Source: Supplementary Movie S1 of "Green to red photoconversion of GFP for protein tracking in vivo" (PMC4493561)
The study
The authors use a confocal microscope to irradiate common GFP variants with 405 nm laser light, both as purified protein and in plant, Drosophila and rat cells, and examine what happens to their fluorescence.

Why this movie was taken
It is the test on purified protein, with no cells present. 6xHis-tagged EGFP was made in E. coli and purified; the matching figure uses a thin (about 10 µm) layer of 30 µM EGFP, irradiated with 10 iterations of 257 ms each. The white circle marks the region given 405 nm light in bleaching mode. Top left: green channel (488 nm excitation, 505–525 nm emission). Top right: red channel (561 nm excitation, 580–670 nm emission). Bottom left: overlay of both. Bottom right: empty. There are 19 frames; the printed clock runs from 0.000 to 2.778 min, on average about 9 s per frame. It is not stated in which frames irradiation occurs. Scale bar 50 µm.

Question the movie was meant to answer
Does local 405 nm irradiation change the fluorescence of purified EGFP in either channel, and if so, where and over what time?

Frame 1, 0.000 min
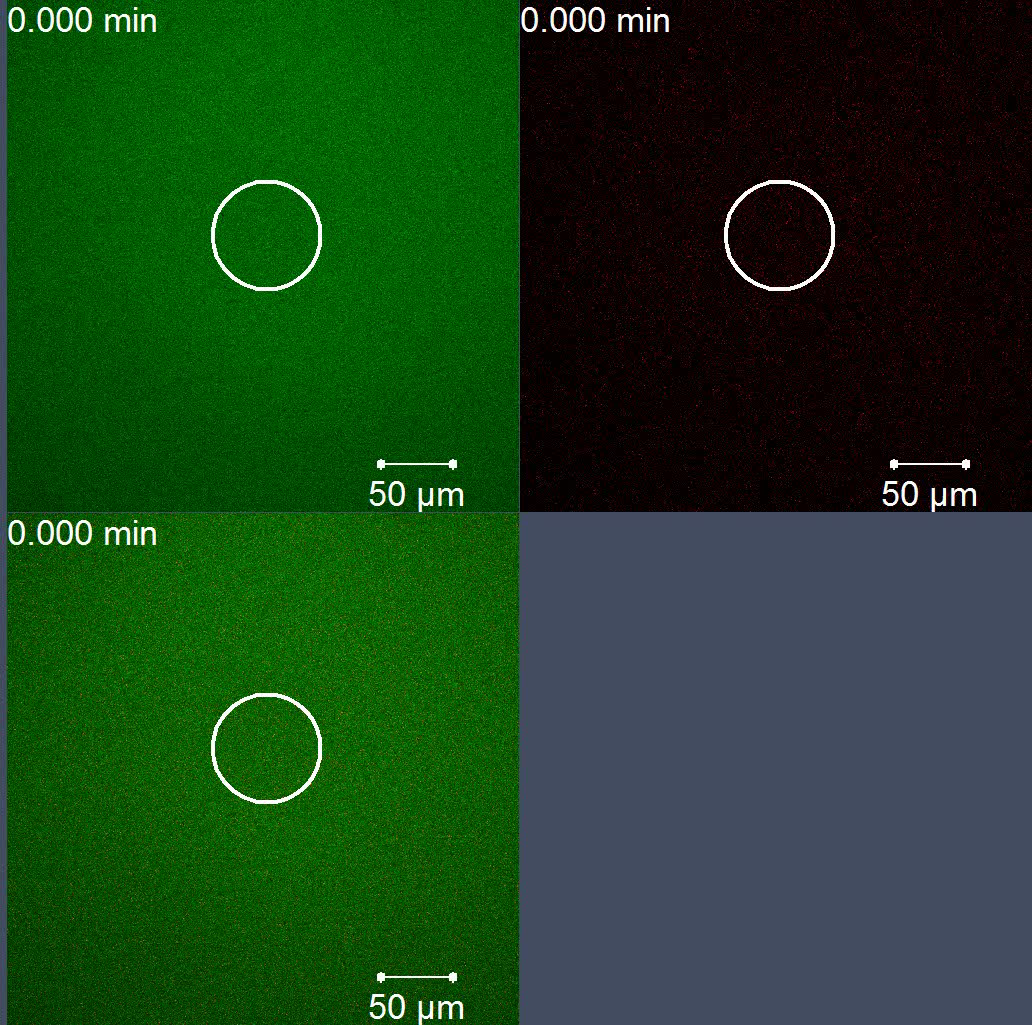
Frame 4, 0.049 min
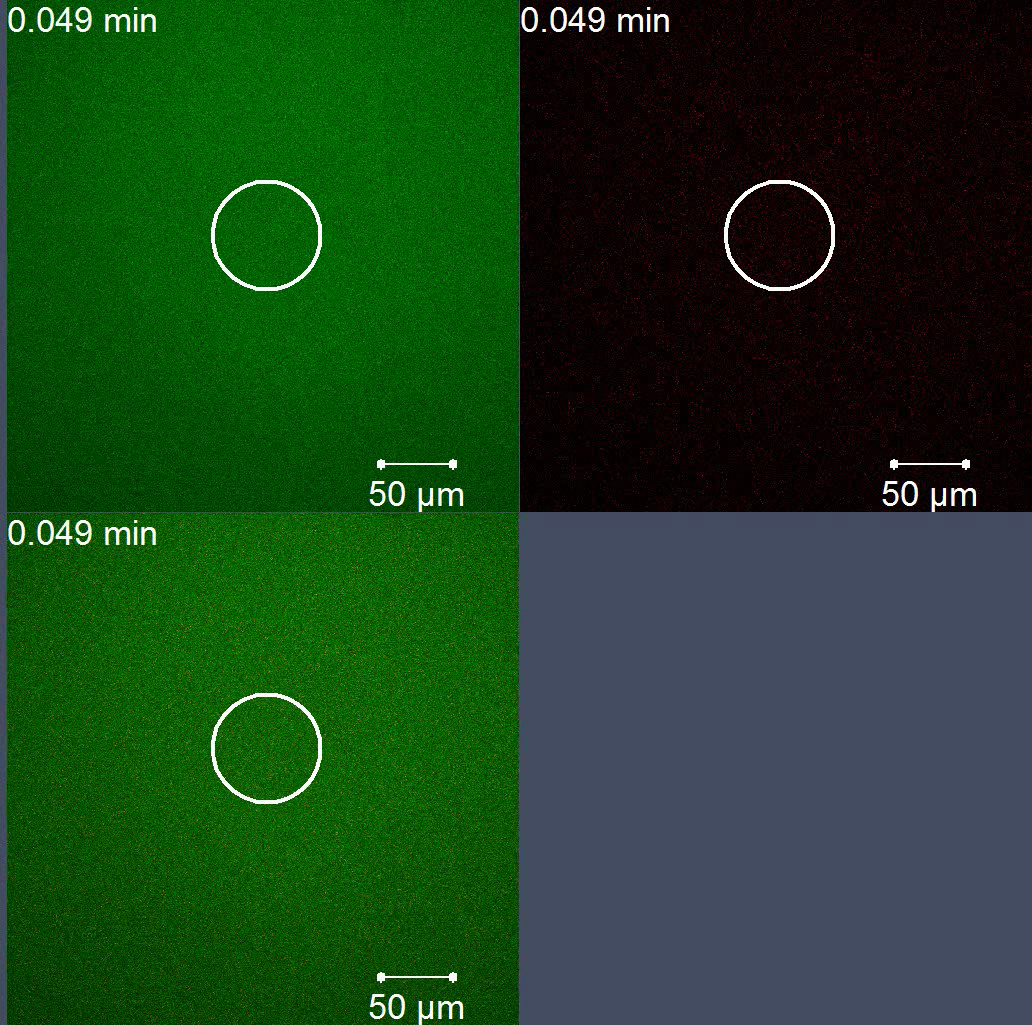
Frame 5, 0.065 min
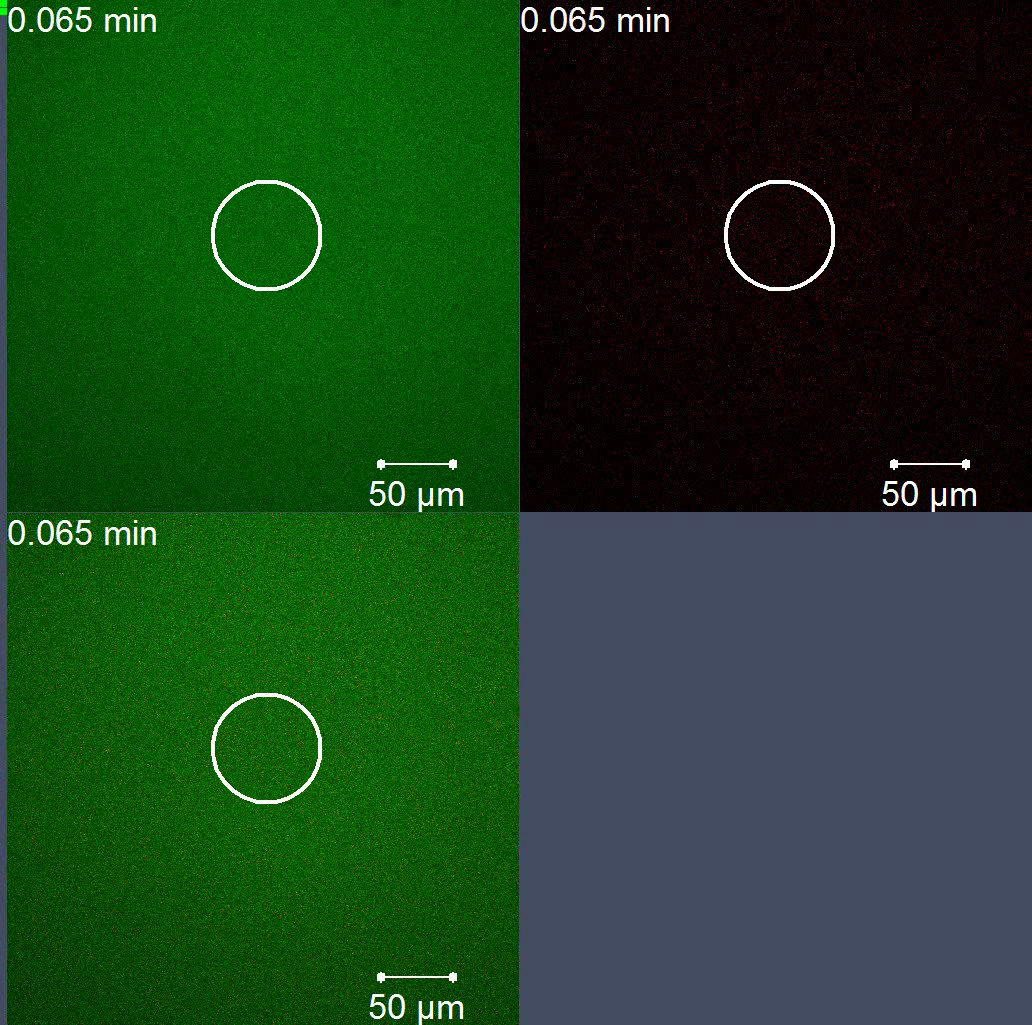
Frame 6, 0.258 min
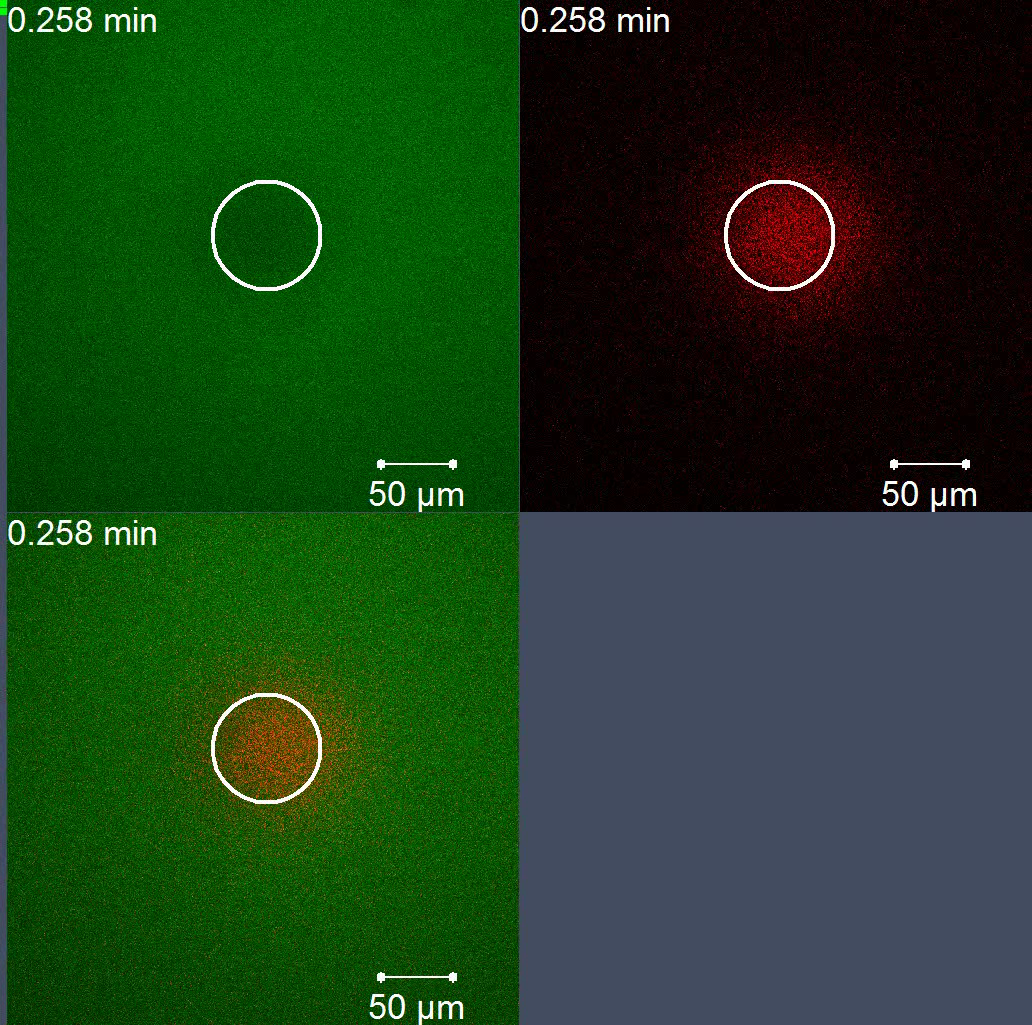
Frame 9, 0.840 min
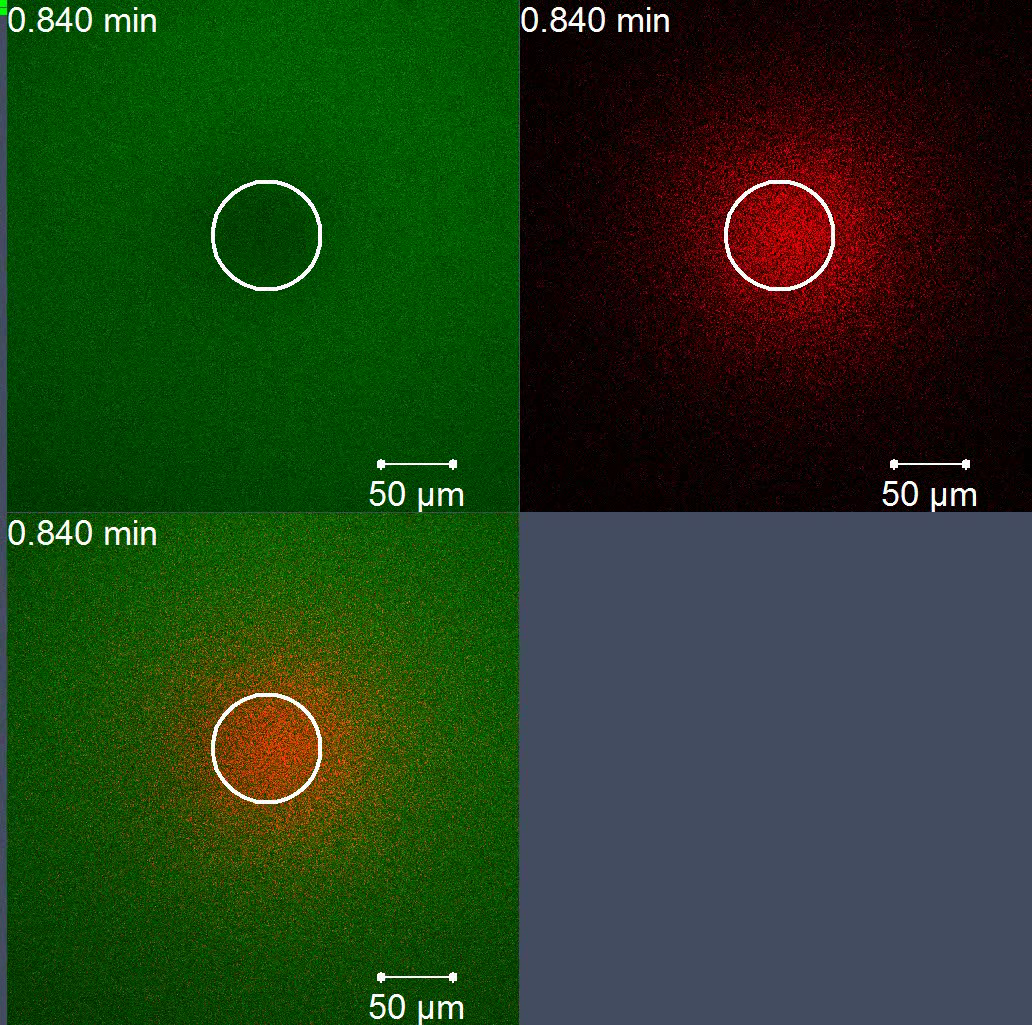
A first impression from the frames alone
Purified EGFP gains 561 nm-excited red emission and loses part of its green emission within one 12 s gap. Seen: the film is even at 0.065 min. At 0.258 min a 561 nm-excited, 580-670 nm signal peaks in the circle while 505-525 nm emission there falls by about a quarter. Spill-over from ordinary EGFP would have fallen with the green signal, so this is a new emitting state. No cells are present, so no cellular enzyme or metabolite is needed. Established: oxidative redding of EGFP in other work is helped by electron acceptors, and a separate redding route occurs at low oxygen. Inference: something already in the film (EGFP itself, oxygen or a buffer component) may serve as the redox partner, or the film may become locally low in oxygen. The dose time is inferred from the event mark and the gap in the clock.

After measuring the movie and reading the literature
Violet light turns purified green protein red
In one film of purified green fluorescent protein, violet laser light made the protein glow red and dimmed its green glow with no cells present, which is exactly what the source paper set out to show and plots.

The key limit comes first: nothing in the movies or paper tests which redox partner, if any, the reaction uses. There is no protein-free, degassed or undosed film, and the cell-free result seen here is one circle in one film.

Within that limit the observation is real. The film is steady for five frames. Across an 11.6 s gap, green in the circle falls 21% (about a quarter at the centre) and 561 nm-excited red rises from 17 to 101 grey levels; random circles before the dose vary by at most 1.5% in green and about one grey level in red. Clipping is negligible and far-field red is unchanged at that moment. Red rising while green falls rules out ordinary spill-over.

The change is not confined to that gap. Whole-field red rises and green falls in 14 of 14 gaps from frame 5 onward, and the red halo widens, as expected if doses repeat and protein diffuses. A dose-plus-diffusion model fits red but predicts far too deep a green loss, so I claim no yield or rate; the quarter is a net figure. Red gain and green loss are centred about 15 µm apart. I suspected channel misalignment, but the channels register exactly in the three plant movies, so the cause is unknown.

All 3 other movies, in plant cells, show the same step at first dose. Unirradiated cells in S3 show no red through frame 10, then a small late rise. None repeats the cell-free test.

This is the source paper's main in vitro result: stated in the text, pictured in Fig. 2a and plotted in Fig. 2d with a 612 nm peak in 2b. The paper also reports that 488 nm alone fails, that yield follows the protonated chromophore, and that GFP-free plant cells show no red. So "new emitting state" and "no cellular metabolite needed" are supported, and already published.

The rest of the interpretation is untested. Later work on purified EGFP separates an oxidative product (575/607 nm) from low-oxygen products (535/600 and 490/565 nm) and saw no red under argon without reductant. The 612 nm peak leans oxidative; persistence for hours leans against it. I put the oxidative route at about 50%, a partner-free violet route at 30% and low oxygen at 20%. As a finding it is ordinary: confirmed, and in the paper.

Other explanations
1) Spill-over of green emission into red: rejected, about 1%. Red rose while green fell under 561 nm excitation. 2) Signal from glass, buffer or burnt contaminant: about 2%. For: no protein-free film. Against: red spreads, depends on EGFP concentration (Fig. 3), GFP-free cells stay dark. 3) Gain or display change: about 1%. Far-field red is unchanged at frame 6 (13.0 vs 12.9). 4) Conversion by 488 or 561 nm imaging light: about 1%. Flat frames 1-5 cover only 4 s, but far S3 cells show red 0.0 through frame 10 and the paper reports no red with 488 nm alone. 5) Low-oxygen reductive redding: about 20% as the route. For: a strong dose could use up oxygen, and those red forms are stable, as here. Against: purified EGFP under argon without reductant gave no red, although with 470 nm light and 2 µM protein. 6) A partner-free route from the protonated chromophore: about 30% as the route. For: 405 nm needed, yield follows the protonated form. Against: never tested. 7) A partner running out causes the levelling-off: not needed for red, not excluded.

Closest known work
Nearest: PMC4493561 (source, opened in full), same experiment and same result, so nothing in the observation is left as new. PMC7405548 (opened in passages): purified EGFP with 470 nm light; separates oxidative redding (575/607 nm) from low-oxygen redding (535/600 and 490/565 nm) and cites the source; differs in wavelength and added reagents. PMC6829896 (opened in passages): EGFP and EYFP redding with added oxidant. PMC4575167 (opened in passages): GCaMP redding with 450-500 nm light, purified protein needing an electron acceptor. Left open: which partner, if any, acts with 405 nm light and no added reagent. The 1997, 2009 and 2010 original reports were seen only as cited there, not opened.

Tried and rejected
Noise (200 random circles), clipping, global gain and spill-over were rejected. The first centre fit stopped on an array-size error and was redone. My diffusion model failed on green depth. I first took the left-right offset of red gain and green loss for channel misalignment; in S2, S3 and S4 the two channels register at 0 px, which speaks against a general misalignment, though those are other sessions and possibly another objective. Cause unknown, and no landmark in this film can settle it. In a check the S4 "right-bottom" box fell on the scale bar and the "near ROI" boxes contain the white circle, so those numbers were discarded. Eight literature searches turned up no separate oxygen or redox test of 405 nm redding of purified EGFP; absence from these searches is weak evidence.

